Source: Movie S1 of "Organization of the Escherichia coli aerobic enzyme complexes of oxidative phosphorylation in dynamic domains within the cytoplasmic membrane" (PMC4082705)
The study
The authors fuse fluorescent proteins to enzyme complexes of aerobic oxidative phosphorylation, with the fusions integrated in the E. coli chromosome to avoid overproduction, and image the complexes in living cells.

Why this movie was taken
It is one of four streams, each of a strain with a different labelled complex. This one should be strain BW25113 egfp-nuoF, in which eGFP is fused to NuoF, a cytosolic-side subunit of respiratory complex I (NADH:ubiquinone oxidoreductase). Cells were grown in minimal medium at 30°C and filmed live by TIRF microscopy, which mainly excites fluorophores close to the coverslip. Single greyscale panel; bright signal is eGFP fluorescence. No deliberate bleaching pulse is described for this movie; photobleaching-recovery experiments are in separate movies. Images were processed for the best signal-to-noise ratio. 35 frames; the frame interval and scale are not stated.

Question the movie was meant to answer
How is labelled complex I distributed in the living cell, and does that distribution change or stay the same over time?

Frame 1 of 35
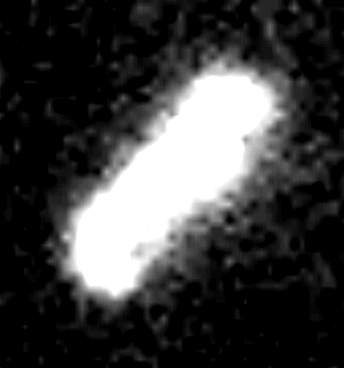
This single rod-shaped E. coli cell carries complex I in its cytoplasmic membrane, the enzyme that starts one branch of its respiratory chain. NuoF sits on the cytosolic arm, where it binds NADH and passes electrons through flavin and iron–sulfur clusters to ubiquinone in the membrane, and the complex pumps protons outward as it does so. Quinol then carries the electrons to the terminal oxidases, and the proton gradient drives ATP synthase. Because eGFP-NuoF is made from the chromosome, its signal should report complex I at near-native numbers, mostly in the membrane facing the coverslip, though unassembled NuoF in the cytosol would also glow. The experiment asks whether these complexes spread evenly or gather in patches, and whether any patches move, exchange or stay put. That matters because quinone must shuttle between enzymes that may or may not lie close together.

At the start, the cell contains abundant eGFP-NuoF along its whole length, from pole to pole, with little signal outside it. The display is saturated over most of the cell, so an even coat and a crowd of dense clusters would look the same here. One flank is a little dimmer beside one pole, which is at most a hint of non-uniform labelling.

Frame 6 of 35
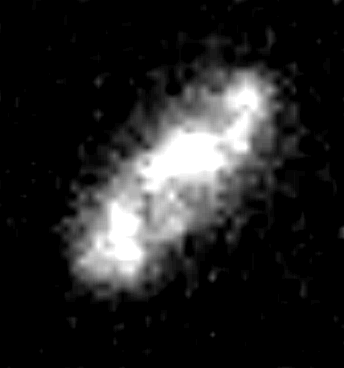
Complex I in this cell is unevenly distributed, and its pattern is mobile. As the total eGFP-NuoF signal falls, probably through photobleaching under the TIRF beam rather than loss of enzyme, the apparently solid coat resolves into dense patches over a weaker background, supporting the earlier hint of non-uniform labelling.

The patches also rearrange. Over the first few frames, complex I is concentrated in one half of the cell, joined to a smaller concentration near the other pole by a weaker zone. The enriched half then breaks up, and by now its polar part has shrunk to a small spot while a broad patch dominates mid-cell. Uniform bleaching would dim the patches in place, so this probably reflects lateral movement of complexes, or groups of them, within the fluid membrane. Rocking of the cell in the thin TIRF field could contribute, although its outline stays roughly in place, and the clipped display prevents counting molecules. Patches need not mean assemblies with other respiratory enzymes, which are unlabelled here.

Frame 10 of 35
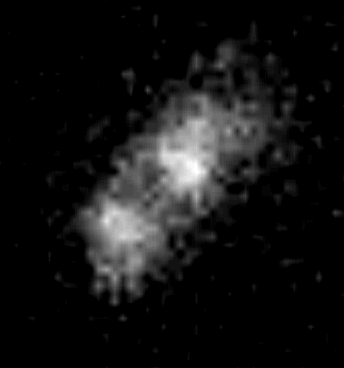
Complex I keeps redistributing while remaining patchy, so no site along this membrane holds a fixed store of the enzyme. From the broad mid-cell patch, the densest eGFP-NuoF signal shifts into one half of the cell, leaving mid-cell weaker. Two enriched regions then lie toward opposite poles, before strong patches reappear at mid-cell and between mid-cell and one pole. By now two dimmer, more diffuse patches remain, and the opposite pole is the dimmest part of the cell, at less than half the average.

As the mid-cell patch reforms, mid-cell signal rises by nearly half in one step while the whole cell dims by about a tenth. Bleaching alone cannot do that, which strengthens the case for lateral movement, although rocking within the TIRF field or eGFP blinking could contribute. The recurring patches could be groups of complexes that move together or repeatedly gather and disperse. They could also be chance crowding: a few tens of independent, unclustered emitters, blurred by the microscope, would give patches of about this contrast, and the number actually glowing is unknown. Patches cannot be matched securely between frames, so the movie does not separate these possibilities, and without a frame interval it gives no speed.

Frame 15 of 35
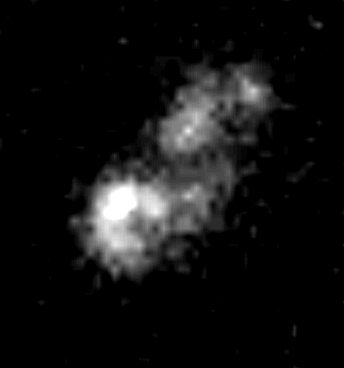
Complex I disperses from mid-cell and becomes concentrated in one half of the cell, toward its pole, so the patches form and dissolve within a few frames. The mid-cell signal of eGFP-NuoF first tightens into a compact patch, then gives way to smaller patches there and at one pole, with a diffuse spread through the opposite half, whose pole had been the dimmest part of the cell. Several patches next lie side by side in the first half, signal gathers in both halves, and finally a region between the first pole and mid-cell becomes much brighter than its surroundings while mid-cell stays weak.

The cell's total signal hardly changes over this interval, and the region that brightens gains as the opposite pole dims. Lateral redistribution of complexes already in view is therefore enough to explain it. A pole tilting closer to the coverslip could add to it, but tilt alone explains poorly how patches separate across the cell's width. In other work, E. coli cytochrome bd lies in mobile domains about 100 nm across holding around 75 complexes, and other oxidative phosphorylation complexes form similar, separate domains [PMC4276291]. Nothing here indicates a lasting preference for poles or mid-cell.

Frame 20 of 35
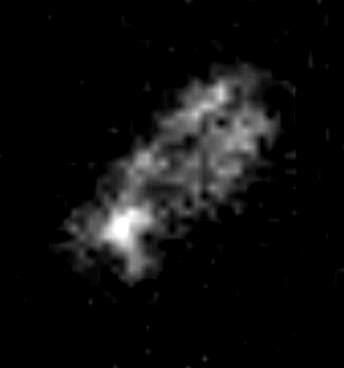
Complex I gathers in both halves of the cell, then spreads out again. The main patch of eGFP-NuoF first enlarges, reaching almost to its pole, while two patches brighten near the opposite pole and fuse into a cap, leaving mid-cell weak. The main patch then shifts inward over successive frames toward mid-cell as its pole dims, and the cap gives way to two patches side by side. By now a compact patch again lies near the first pole, with faint, uneven signal along the rest of the cell.

The pattern changes only gradually from frame to frame during the inward shift, which is the best sign so far that a group of complexes can drift together, though overlapping gatherings in succession would look the same and the final patch may be a new one. These patches are also broader than before and stand out more, at a time when the cell is not dimming, so loss of fluorophores does not explain them. Simple rocking should brighten one end at the other's expense, but here both ends brighten and whole-cell signal rises by about a fifth. Unbleached complexes entering from the membrane facing away from the coverslip could do that, as could a change in focus or display scaling.

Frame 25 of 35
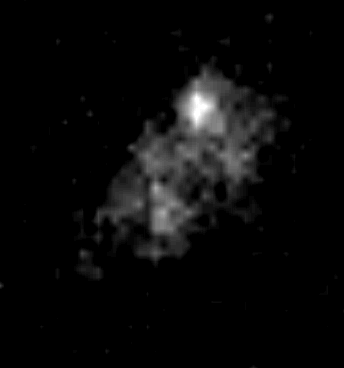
Complex I now rearranges faster than the movie can follow, each frame resembling the one before less than it did during the inward shift. The compact eGFP-NuoF patch near the first pole is lost in a single step, leaving diffuse signal there and a patch beyond mid-cell along one flank. Concentrations then appear in both halves and break up, leaving three weak regions along the cell as the first pole empties. By now one compact patch stands out on a flank in the opposite half, short of its pole, with a weaker patch in the first half and the first pole still almost empty.

Complexes probably move laterally too fast for this frame rate, so a patch in one frame need not be the patch in the next. Bleaching also leaves fewer glowing complexes, so chance crowding and image processing could make individual molecules look patchy. The sudden bright patch holds close to a fifth of the cell's light in well under a tenth of its area. That suits several labelled complexes lying close together, but it does not show that they are bound to one another, and blinking or a change in focus could contribute. No site retains the enzyme.

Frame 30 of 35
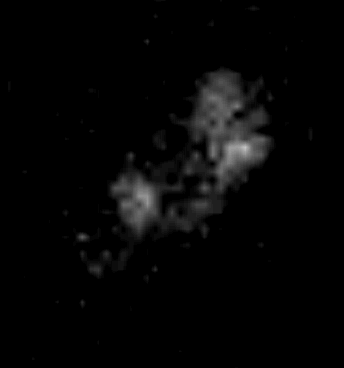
Complex I disperses, gathers tightly once more in the opposite half, then disperses again. The compact eGFP-NuoF patch there fades as signal spreads over both halves, and one frame later a compact patch of similar size, at least a fifth brighter than the earlier one, sits in that half's polar cap. In the next frame it has given way to two broader patches in the same half, and the signal then thins throughout the cell until the first pole's half is nearly empty. By now enriched regions lie on opposite flanks in the two halves, with weak signal between them.

The bright patch holds about a fifth of the cell's light, which suits several labelled complexes lying close together for one frame, since chance blinking of many eGFPs in unison is unlikely. So few fluorophores remain that a chance meeting could produce it, and a brief change in focus could add to it. Its loss in one step fits complexes spreading out or leaving the illuminated membrane better than bleaching, because signal persists nearby. The first pole's half regains signal several-fold after near-emptiness while mid-cell does not, again suggesting lateral exchange, although whole-cell signal more than halves and partly recovers, so focus or display scaling probably contributes.

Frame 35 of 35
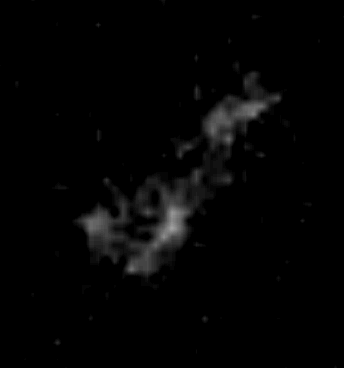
Complex I spreads out, then gathers again, and it ends the movie as patchy and changeable as before. Two compact eGFP-NuoF patches, one in each half of the cell, give way to a more continuous band along most of its length, lying toward one flank, with a separate spot at one pole. Signal next concentrates as a broad patch in that pole's half and stays there for two frames, then splits toward the two flanks while the signal near the other pole narrows into an elongated patch.

That brief persistence suggests some gatherings outlast a single frame, but none becomes a fixed site. The lean toward one flank could come from the cell rolling slightly in the thin TIRF field. Mobile complexes can still work together if quinone diffuses between enzymes, though respiration is not measured here. Late in bleaching, few fluorophores remain, and up to about two fifths of the cell is cut to black by the display, so the gaps may hold weak, dispersed complex I that is no longer shown. Overall, the movie supports an uneven, continually changing distribution, without showing what holds the patches together or whether anything does.

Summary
Complex I oxidises NADH, reduces quinone in the cytoplasmic membrane and pumps protons outward; quinol passes the electrons to terminal oxidases, and the proton gradient powers ATP synthase. Time can be given only as frame number. At frame 1, eGFP-NuoF fills the whole cell, but the saturated display hides any pattern. By frame 6, as the signal falls, probably through bleaching, dense patches appear over a weaker background. By frame 10, complex I is enriched at mid-cell and nearer one pole. From frame 10 to 15 total signal holds steady while complex I gathers in one half, and around frames 16 and 17 broad patches occupy both halves. By frame 20, a compact patch lies near the first pole; by frame 25, the brightest patch lies in the other half. A compact bright patch appears in that half's polar cap for one frame, at frame 27. At frame 35, dim patches occupy both halves. The patches probably reflect lateral movement of complexes, with chance crowding, focus and processing contributing more as fluorophores become fewer.

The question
The movie answers this partly. Labelled complex I appears unevenly distributed, and its pattern changes throughout: a pattern partly persists into the next frame but is unrecognisable about five frames later, with no lasting store at any one site. Frame 1 cannot show whether the starting distribution was even. Regions that regain signal while the whole cell dims or holds steady support movement, and in a companion bleaching movie of this strain the bleached end regains its share of the signal; rocking, focus or display scaling could still contribute here. In other work, E. coli cytochrome bd and other oxidative phosphorylation complexes lie in mobile domains, but so does a simple GFP-tagged membrane helix foreign to the cell [PMC4276291], so patches need not reflect respiratory function. Patches cannot be followed securely between frames, and a few tens of independent emitters would look similarly patchy at mid-movie, so the movie does not show whether they are stable clusters that travel or temporary crowds. Without a frame interval or scale, it gives no speed or patch size, and one cell cannot show how general this is.

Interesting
1. Averaged from frame 10 onward, signal is about a quarter weaker at mid-cell than midway along each half, although earlier frames do not show this. Complex I might be excluded from a future division site, the cell might lie further from the coverslip there, or chance might produce it. Confidence is low. Averaging many cells alongside a uniform membrane dye would test it.

2. The half nearly emptied before frame 30 regains signal, and both ends brighten together at frame 16, so complexes may exchange with the far-side membrane. Confidence is low, because whole-cell brightness also fluctuates. Bleaching only the coverslip-facing membrane and tracking recovery, with focus locked and fixed cells as controls, would test it.

3. Weak signal persists between patches until the display cuts it to black. It could be dispersed complex I, or unassembled NuoF in the cytosol, which would move fast and blur the pattern. Confidence in either source is low. Single-molecule tracking could separate slow from fast populations, and a strain lacking Nuo membrane subunits would show what unassembled NuoF looks like.

